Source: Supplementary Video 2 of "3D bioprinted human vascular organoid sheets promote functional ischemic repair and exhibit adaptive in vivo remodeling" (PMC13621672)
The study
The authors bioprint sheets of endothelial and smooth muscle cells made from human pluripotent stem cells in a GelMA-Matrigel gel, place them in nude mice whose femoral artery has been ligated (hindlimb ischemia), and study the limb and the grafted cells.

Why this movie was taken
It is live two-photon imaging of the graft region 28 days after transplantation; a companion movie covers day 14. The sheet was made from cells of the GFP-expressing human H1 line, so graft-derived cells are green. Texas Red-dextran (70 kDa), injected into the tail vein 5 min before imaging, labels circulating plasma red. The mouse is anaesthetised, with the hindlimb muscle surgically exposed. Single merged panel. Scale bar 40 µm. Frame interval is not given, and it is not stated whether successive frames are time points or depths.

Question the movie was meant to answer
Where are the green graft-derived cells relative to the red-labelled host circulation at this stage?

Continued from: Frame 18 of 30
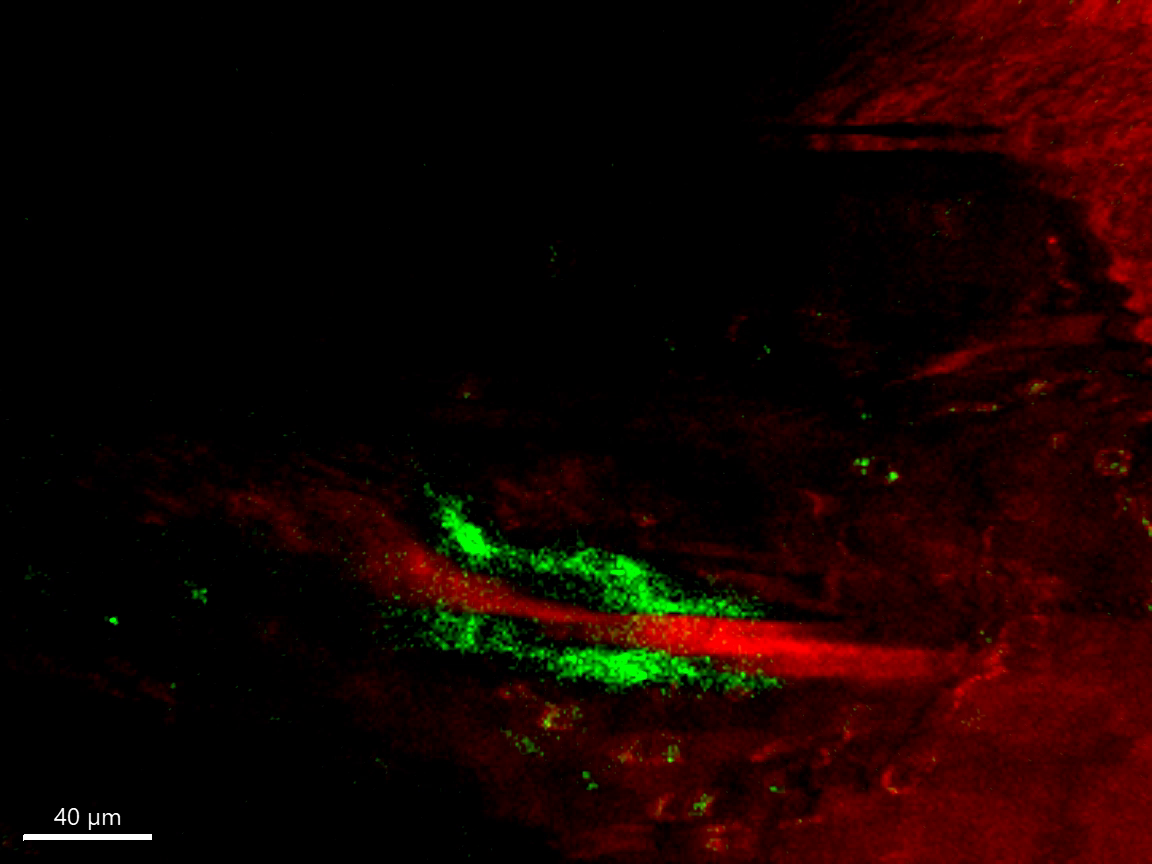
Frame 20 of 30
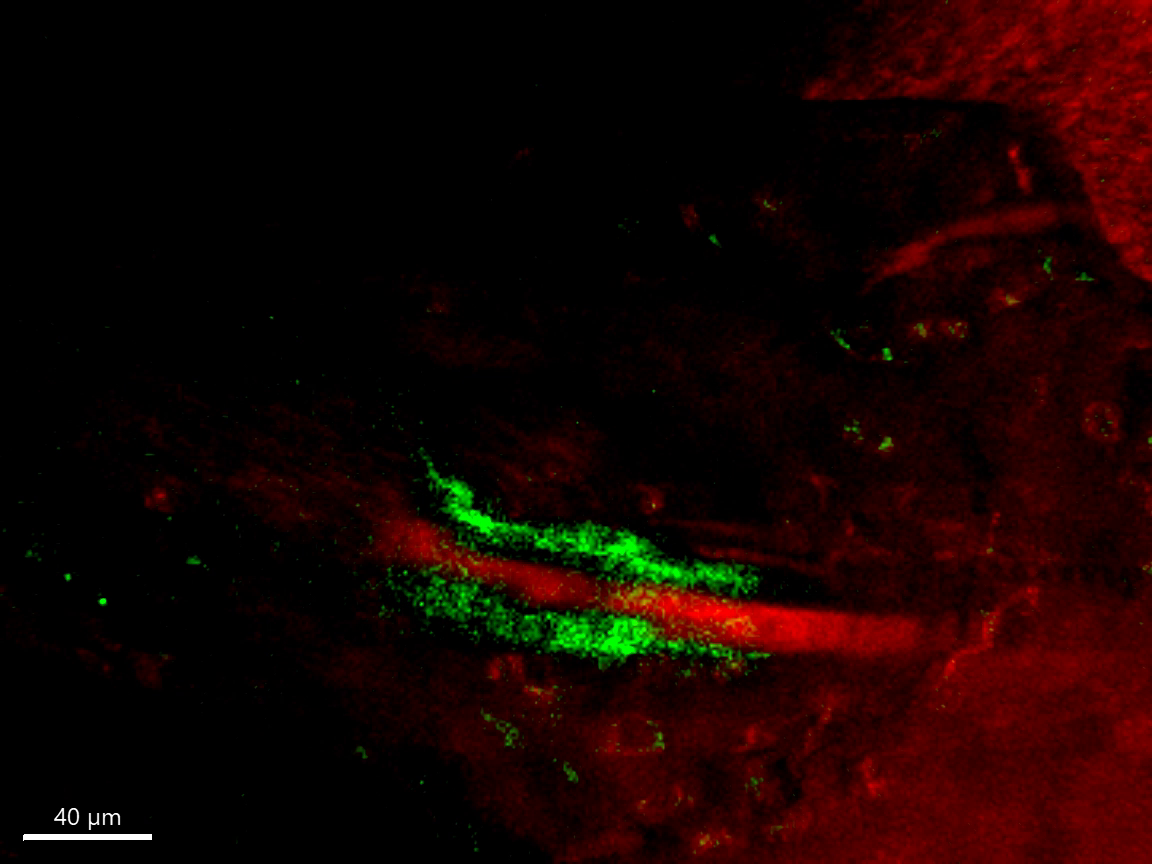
The muscle recoils from the jolt and carries the human cells with it. The neighbouring vessel springs back about 30 µm, almost all of it in the first frame, and the split tissue edge becomes single again. The graft then follows by roughly 9–13 µm, both bands and lumen together. This reversibility fits passive tissue movement rather than vessel remodelling.

GFP speckle now overlies the bright lumen as far as the ends of both bands and stops there, although bright dextran continues beyond. Dextran bleeding into the GFP channel should have continued too, so the speckle more likely comes from human cells above or below the lumen. That strengthens the case for a partial cuff covering a discrete stretch of vessel.

The close apposition toward the brighter end largely holds: along one band a strip of only about 2 µm comes between the cells and plasma, and it carries faint GFP rather than none. Dextran in the mid-segment is as weak as before, with plasma signal on both sides, so blockage is unlikely.

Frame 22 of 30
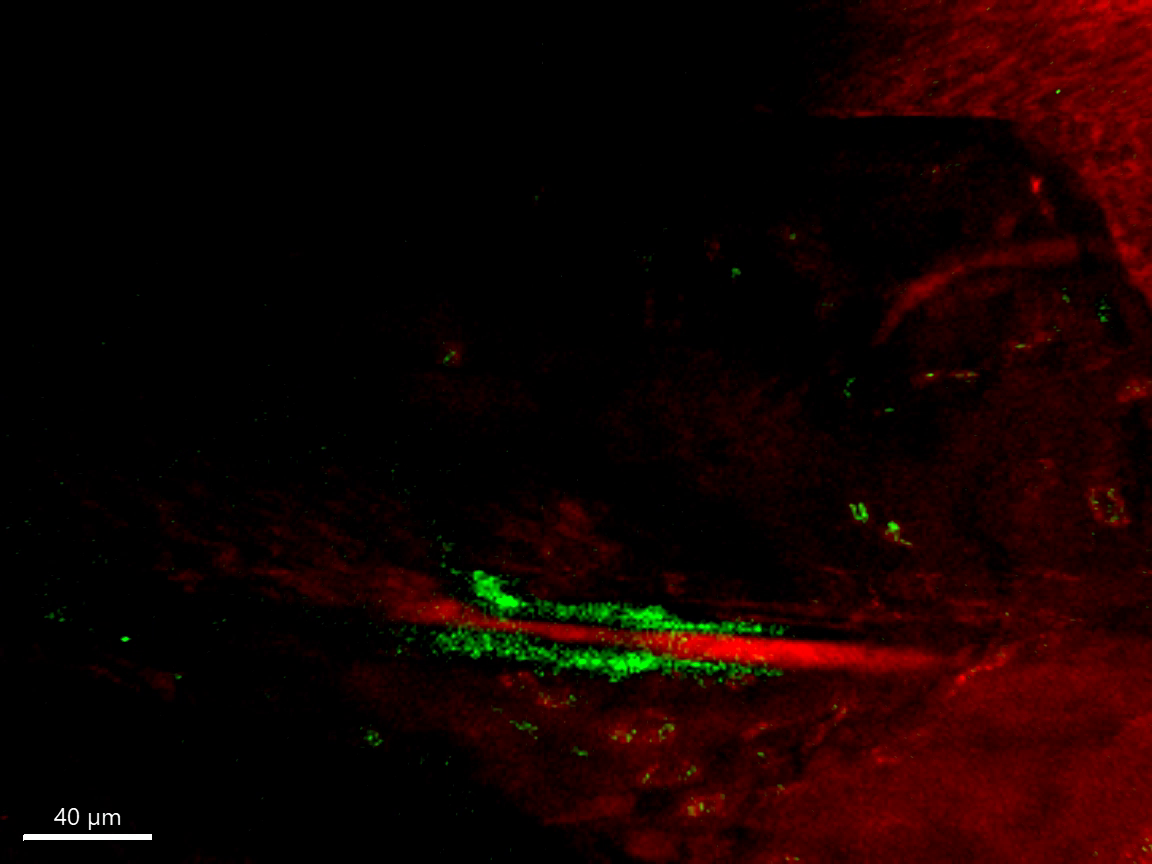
After a nearly still frame, the muscle moves abruptly and its motion squeezes the image of both vessel and human cells. The lumen thins from roughly 14 to 8 µm and the thickest GFP clusters come from about 30 to 15 µm apart, yet vasoconstriction is unlikely. A constricting vessel would thicken its wall as the lumen closes, whereas the GFP bands thin along with the lumen and keep their length. Spots in the muscle on one side shift about 30 µm toward the graft, some on the other side roughly 5 µm the opposite way, and the neighbouring vessel looks stretched. Tissue probably moved with the scan, then against it.

GFP speckle still overlies the bright lumen and stops near the band ends, which again fits a partial cuff. The narrowed gaps beside the plasma are not evidence of new contact. Dextran still fills the lumen through the dimmer mid-segment and beyond the graft cells, with no visible leak.

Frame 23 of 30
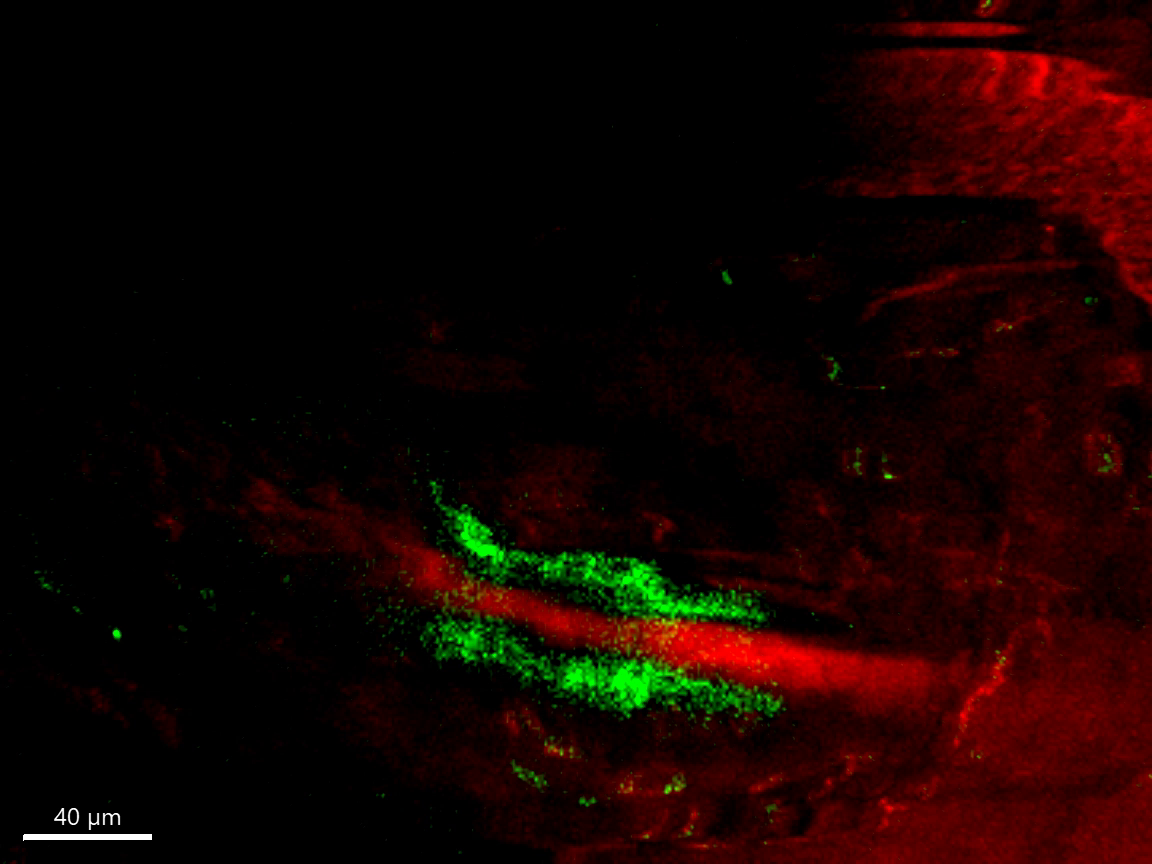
The muscle rebounds, and the human cells and their perfused vessel spread back out, so the thinning in the last frame was not lasting vasoconstriction. The lumen returns from about 8 to 14–16 µm and the thickest GFP clusters from about 15 to 32 µm apart, while the bands themselves thicken. Spots in the muscle on both sides move roughly 14–17 µm away from the graft, so more than the vessel is spreading. The neighbouring vessel becomes thinner and flatter in the same frame; opposite changes in two vessels fit uneven tissue motion during the scan better than a shared change in pressure or tone.

Dark gaps of about 3–7 µm reopen between the human cells and plasma in the mid-segment, confirming that the earlier closeness there was not new contact. Beside the thickest clusters, however, GFP still runs up to the plasma on both sides without a resolvable gap. GFP speckle still overlies the lumen, now clearly at the dimmer end too, and fades near the band ends, consistent with a patchy cuff whose cells may be perivascular, endothelial or both. Dextran remains continuous through the graft segment, with no visible leak.

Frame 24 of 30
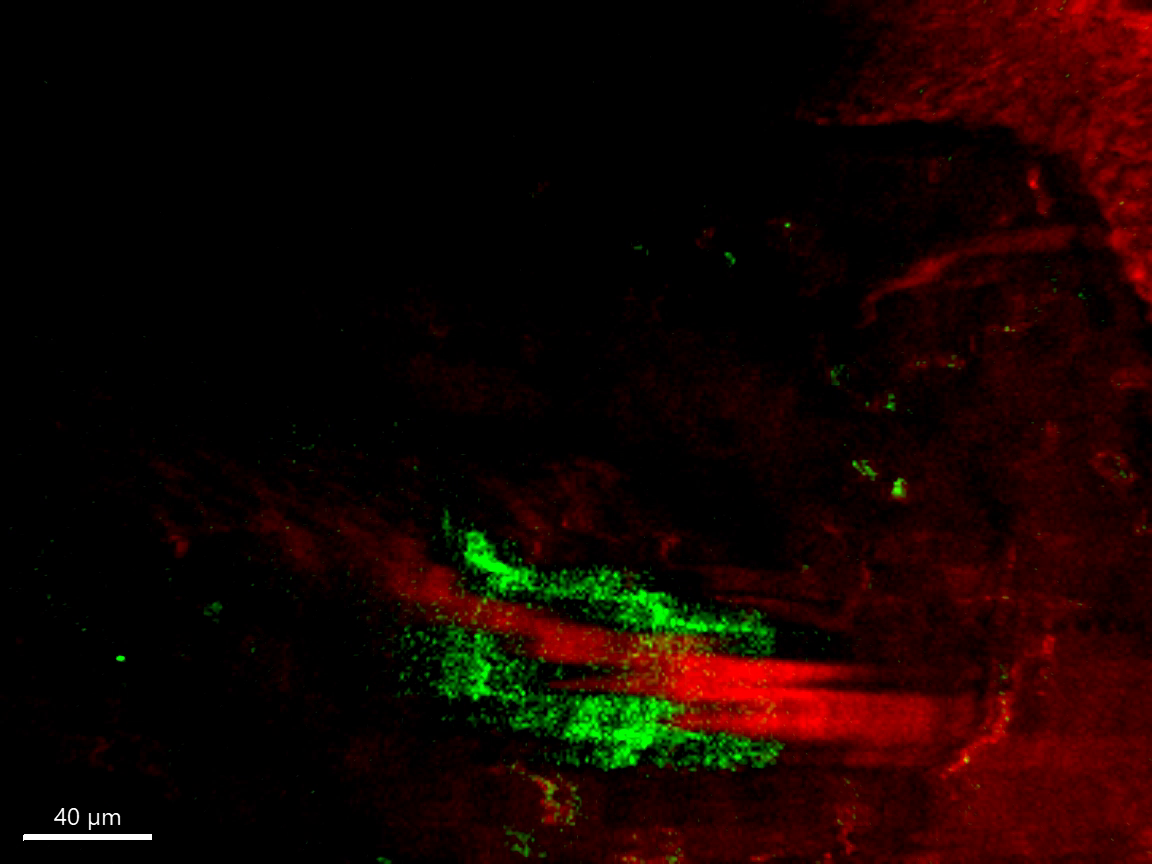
The muscle moves again, stretching the graft region and briefly distorting the image of the perfused vessel. The lumen's bright part appears to fork into pointed, interleaved strips and spreads from about 16 to 25 µm, while the thickest GFP clusters move from about 33 to 39 µm apart. Real branching or dilation is unlikely: spots between the two vessels move only about 5 µm, whereas those beyond the graft move roughly 14–21 µm, so the tissue probably shifted mainly as the scan crossed the graft. The neighbouring vessel regains thickness and the split tissue edge becomes single, which supports reading their earlier shapes as motion too.

One plasma-filled strip seems to push into a human-cell band. It probably comes from this distortion rather than leakage or a lumen between graft cells, because no diffuse dextran halo accompanies it. GFP speckle still overlies the lumen, compatible with a partial cuff, but this frame cannot establish new contact. Dextran still fills the vessel along and beyond the graft.

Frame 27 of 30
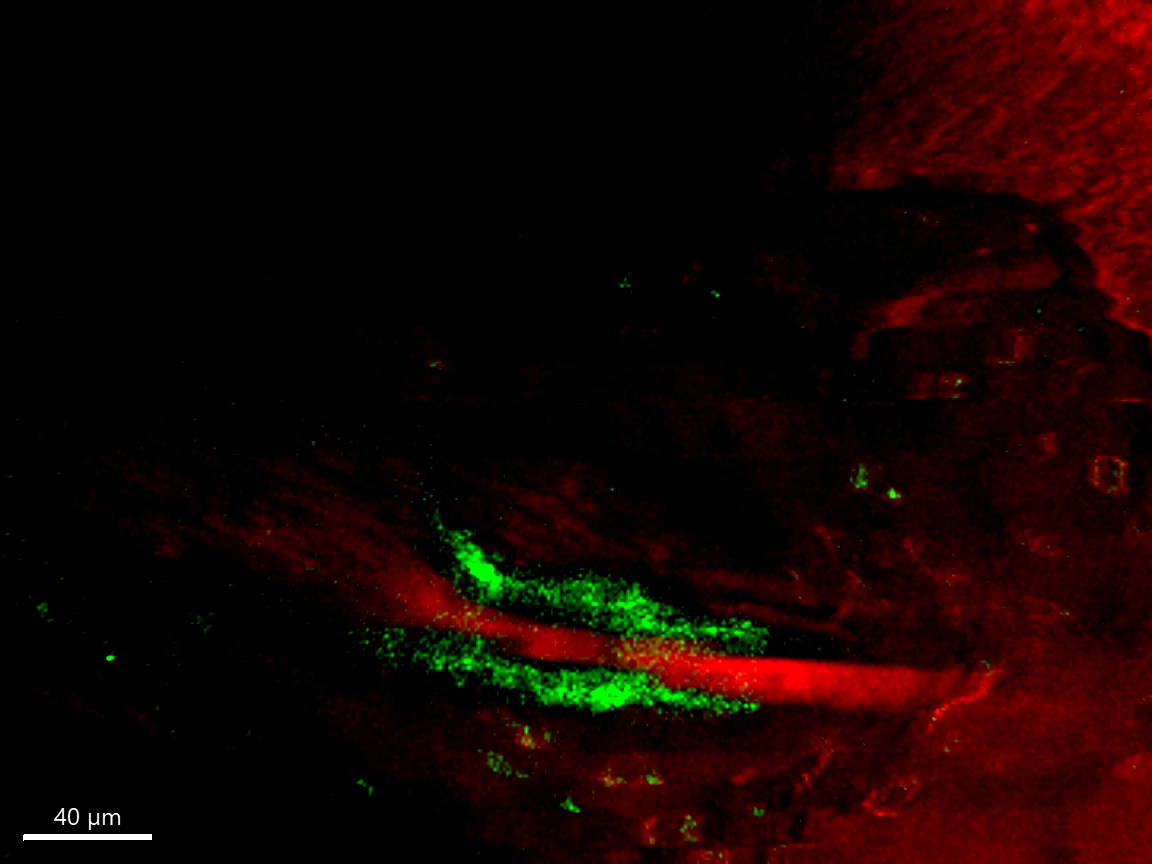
The perfused vessel settles back into one smooth tube with its human cells alongside, after forking, nearly rejoining and forking again. Dextran that seemed to push into a graft-cell band disappears, reappears in part and is gone again without leaving a stain. Leaked 70 kDa dextran would be expected to linger, so this supports distortion by muscle motion. The bright part of the lumen settles at roughly 11–15 µm and the thickest GFP clusters at about 28 µm apart. Spots beyond the graft move some 18–25 µm toward it, so tissue recoil explains the narrowing better than vasoconstriction. Meanwhile the tissue edge near the neighbouring vessel shifts about 20 µm over the three frames, nearly half of it in the latest one, and that vessel looks doubled, then smeared, though the graft is steady.

In the steadier view, GFP speckle overlies plasma between the thickest clusters and lightly at the dimmer end. Dark gaps of about 2–6 µm separate the bands from the lumen along the dimmer half, while GFP comes within about a micrometre of plasma from the clusters toward the brighter end. This fits a patchy cuff, without showing whether its closest cells are perivascular or endothelial.

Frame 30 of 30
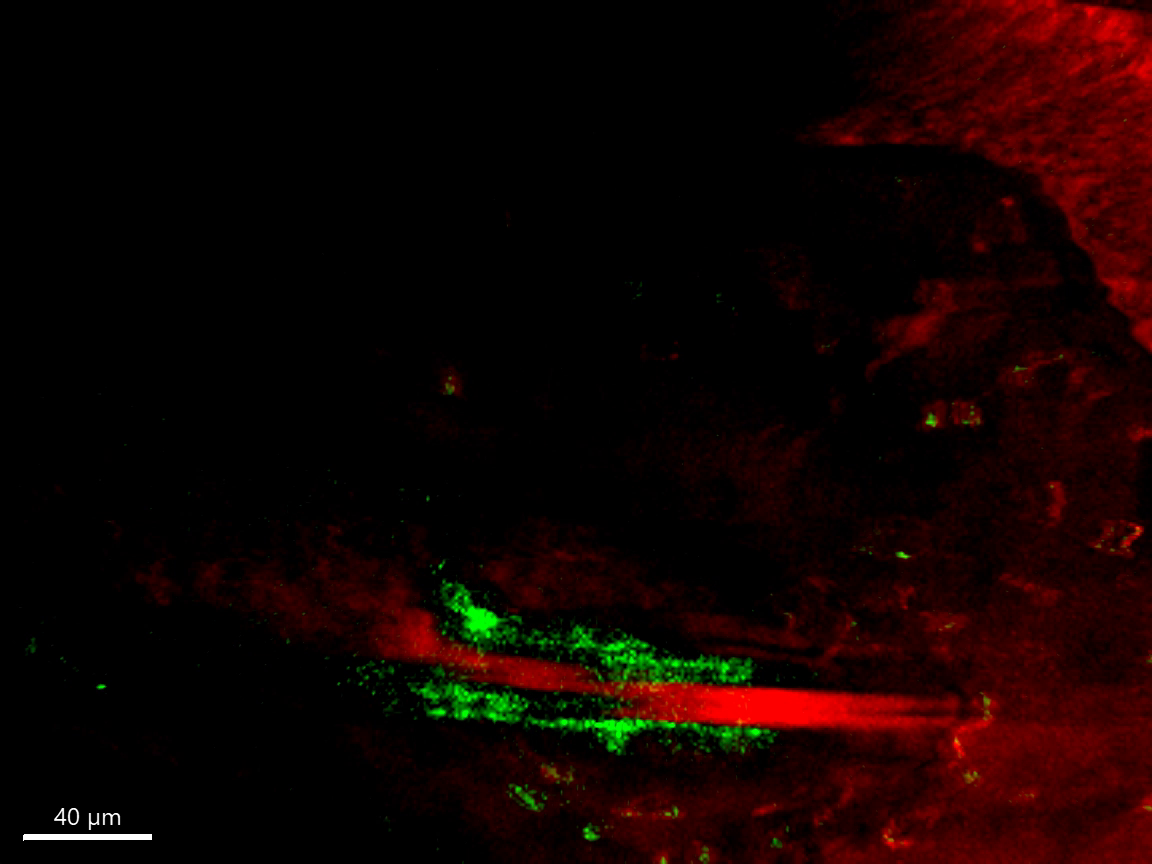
The human cells stay with the perfused vessel to the end, while the muscle squeezes, stretches and squeezes it again. The thickest GFP clusters go from about 28 µm apart to 21, 29 and then 21 µm, and the lumen narrows and widens in step. This is still not vascular tone: in the last frame, graft cells and spots on the side toward the neighbouring vessel shift about 13–18 µm, those on the far side only 9–12 µm, so the tissue between is compressed. The lower band's closeness to plasma is therefore not new contact.

Throughout the movie the GFP bands keep their pattern, speckle overlies the lumen between the clusters, and dextran continues beyond the graft cells without a visible leak. Human cells thus lie closely around a vessel connected to the host circulation, as a partial cuff that reaches the plasma edge beside its thickest clusters and stands a few micrometres off in the dimmer mid-segment. The stand-off suggests perivascular cells there; whether any cells also line the vessel as endothelium needs a depth series and endothelial and smooth muscle markers.

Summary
At day 28, surviving GFP-positive human cells form two bands, about 100 µm long, along a dextran-filled vessel in the mouse muscle. Dextran shows that the lumen is connected to the mouse circulation; GFP shows human origin but not endothelial or smooth muscle identity. Frame spacing is unknown, so times are frame numbers. The GFP pattern is the same from first frame to last, so the frames are more likely time points near one depth than a depth series.

From frame 1 to 5 dextran brightens and appears farther beyond the human cells while GFP over the lumen falls by about half, probably because the imaged plane moved deeper into the vessel. Later, too, dextran beyond the graft brightens and GFP over the lumen tends to fade as the tissue shifts away from the neighbouring vessel. The lumen seems to split in frames 8, 11, 17, 24 and 26, but each time becomes one tube again. Widening near frame 13, narrowing at 22, rebound at 23 and the changes at 28–30 accompany movement of surrounding tissue. Muscle motion during scanning, a known problem in live two-photon imaging (PMC7187339), therefore explains these changes better than branching or vascular tone. Throughout, the human cells stay with the vessel and dextran still fills it, without visible leakage. No growth, migration or division is evident. Blood flow itself is not resolved.

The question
The movie answers partly. Human cells lie closely along both sides of a plasma-filled vessel connected to the host circulation, shown best in frames 10, 18 and 23 and again in frame 30. Dextran continues about 45–65 µm past the GFP bands, while the neighbouring vessel has almost no GFP along it. GFP speckle over the lumen stops where the bands end although bright dextran continues, so it is not dextran bleed-through and suggests that cells also lie above or below the lumen. From the thickest clusters toward the brighter end, GFP comes close to plasma, usually within 1–2 µm; along the dimmer mid-segment it stands off by several micrometres. This favours a patchy cuff, perivascular at least where it stands off. Human endothelial lining is neither shown nor excluded. Without known depths or cell-type markers, full enclosure, and whether the vessel is host, graft-derived or mixed, remain unresolved.

In the companion day-14 movie, GFP marks short, separate cells scattered between and beside perfused vessels, without a continuous sleeve. The field and scale differ, so this does not show that the scattered cells later form sleeves.

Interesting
The human cells stop while the lumen continues (frames 10, 18, 30). This could mark a mixed human–mouse vessel or a host vessel that recruited human mural cells. The boundary is clear in this view, but its meaning is uncertain. A depth series followed by human- and mouse-specific CD31 and smooth muscle staining would test it.

Gaps of roughly 2–10 µm separate the GFP bands from plasma in the mid-segment (frames 13, 18, 23), and dextran is weakest in every frame just beside the thickest clusters. Host endothelium, matrix or dim human endothelium could fill the gaps; overlying human cells, a deeper course or a narrow lumen could weaken dextran. I am moderately confident in both features, though motion changes gap width. Endothelial and basement-membrane staining, or electron microscopy, could identify the layer, and a depth series the cause of the dimming.

Near its far end, the dextran-filled vessel fades close to a thin, winding structure (frames 10, 18, 30). This might be a junction with a small host vessel, but a fibre or the vessel leaving focus is equally possible, so confidence is low. Motion-gated depth imaging, second-harmonic imaging of collagen and tracking of labelled red cells could distinguish these.

